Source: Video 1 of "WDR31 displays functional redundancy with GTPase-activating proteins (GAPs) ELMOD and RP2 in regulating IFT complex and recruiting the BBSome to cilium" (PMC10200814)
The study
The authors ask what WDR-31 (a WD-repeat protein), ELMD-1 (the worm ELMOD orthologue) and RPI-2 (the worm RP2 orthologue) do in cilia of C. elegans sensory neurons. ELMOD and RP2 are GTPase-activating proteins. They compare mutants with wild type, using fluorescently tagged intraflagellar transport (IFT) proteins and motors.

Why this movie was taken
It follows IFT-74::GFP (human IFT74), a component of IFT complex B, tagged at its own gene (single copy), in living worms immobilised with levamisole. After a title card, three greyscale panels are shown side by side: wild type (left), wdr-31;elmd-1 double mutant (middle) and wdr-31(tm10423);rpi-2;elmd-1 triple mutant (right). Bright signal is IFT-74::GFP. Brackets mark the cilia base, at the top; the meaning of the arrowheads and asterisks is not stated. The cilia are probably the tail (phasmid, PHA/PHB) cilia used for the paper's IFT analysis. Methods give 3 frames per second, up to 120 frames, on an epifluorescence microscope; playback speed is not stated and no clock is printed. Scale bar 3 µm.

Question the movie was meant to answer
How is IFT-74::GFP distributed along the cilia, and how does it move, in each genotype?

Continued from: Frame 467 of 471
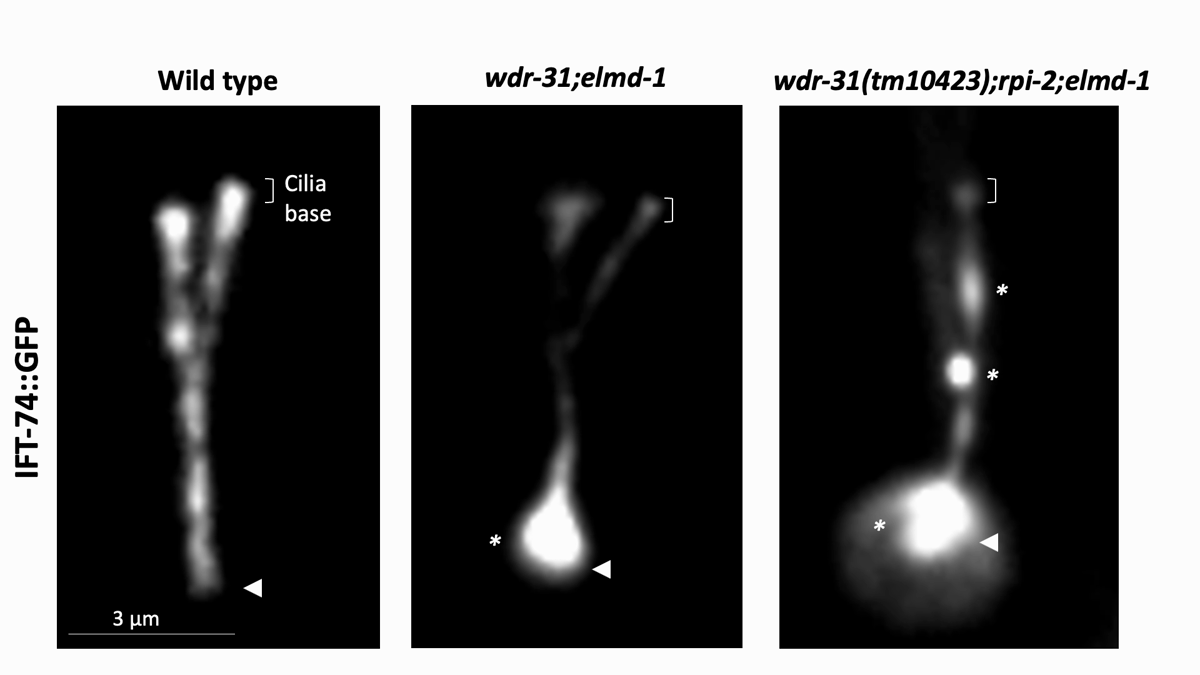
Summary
The neuron maintains its cilium by intraflagellar transport: trains load at the base, kinesin-2 motors carry complex B tipward, and in wild type dynein-2 is known to return it. The movie prints no clock, so times are frame numbers. After the title card, wild-type cilia keep loaded bases throughout (frames 73–467). IFT-74 patches leave both bases and move tipward; one can be followed from its base for more than 2 µm, from about frame 290 to 419. Patches start slowly near the base and then speed up. Near the tip, signal arrives and later shifts back toward the base (frames 213–255 and 370–413), and no lasting pool builds up, so delivery and removal seem balanced.

The double mutant also sends patches tipward in both cilia, and one faint patch moves baseward (219–261), yet its distal bulb is already present at frame 73 and persists to 467. Its panel dims steadily, probably through bleaching, with abrupt whole-panel steps at 134 and 346–352 that are not biological. The triple mutant has a dim base, and its shaft clumps and distal mass hold position throughout, while faint pulses repeatedly creep from the base toward the first clump. The deposits formed before filming, so their assembly was not seen.

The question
The movie answers the distribution part clearly and the movement part in outline. IFT-74 spreads along the whole wild-type cilium with a weak tip, concentrates in a distal bulb in the double mutant, and collects in shaft clumps plus a distal mass in the triple mutant (frames 134, 255, 352 and 467). Outward movement is visible in all three genotypes, although very faint in the triple mutant. Baseward movement is visible in wild type, seen once in the double mutant and not resolved in the triple mutant, where the signal is too weak to call it absent. Patches advance about 0.1–0.2 µm per new image, or 0.3–0.6 µm/s if images are 0.33 s apart. Published speeds are higher, about 0.75 µm/s outward in the middle segment, 1.2 µm/s in the distal segment and 1.2 µm/s inward (PMC3112216), so these values are provisional. Entry and outward transport persist, so impaired turnaround or return is the likelier cause. One example per genotype, without single mutants or rescue, cannot assign roles to individual proteins. A later study reports tip accumulation and fewer moving IFT particles in the triple mutant (PMC13528428).

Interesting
1. Complex B stalls at discrete mid-shaft sites in one triple-mutant cilium even though faint pulses keep leaving its base. Another complex B subunit, OSM-6, shows stationary shaft and tip deposits in the same paper's companion movie, so this is probably not peculiar to IFT-74. In companion movies the dynein-2 heavy chain CHE-3 instead piles up along the proximal shaft in the triple mutant, and the complex A subunit IFT-140 is weak beyond the base. Complex B may therefore be carried out without enough return machinery. This is a guess across different animals; imaging complex B with dynein-2 or complex A in the same cilium, plus FRAP, would test it.

2. The triple mutant's distal mass lies in a rounded halo about 3 µm across that persists throughout. It could be a swollen ciliary ending or shed material; out-of-focus light is a serious alternative. In C. elegans, cilia tips release vesicles to the environment, and loss of the BBSome protein BBS-8 increases this tip budding, whereas glia take up vesicles shed at the base (PMC8492061). Confidence is low. Confocal stacks with ciliary-membrane and glial markers would test it.

3. One double-mutant base flares sideways to about 1 µm (frames 134 and 255), against roughly 0.5–0.7 µm in the wild-type bases. This might reflect an enlarged periciliary membrane or complex B held outside the transition zone, although cilium orientation could mimic it. Triple mutants do let the periciliary protein TRAM-1 leak into the cilium (PMC13528428), so the gate deserves testing here. Confidence is low to moderate. Transition-zone and periciliary markers in many animals, including single mutants and rescued worms, would show whether it is real and which gene matters.

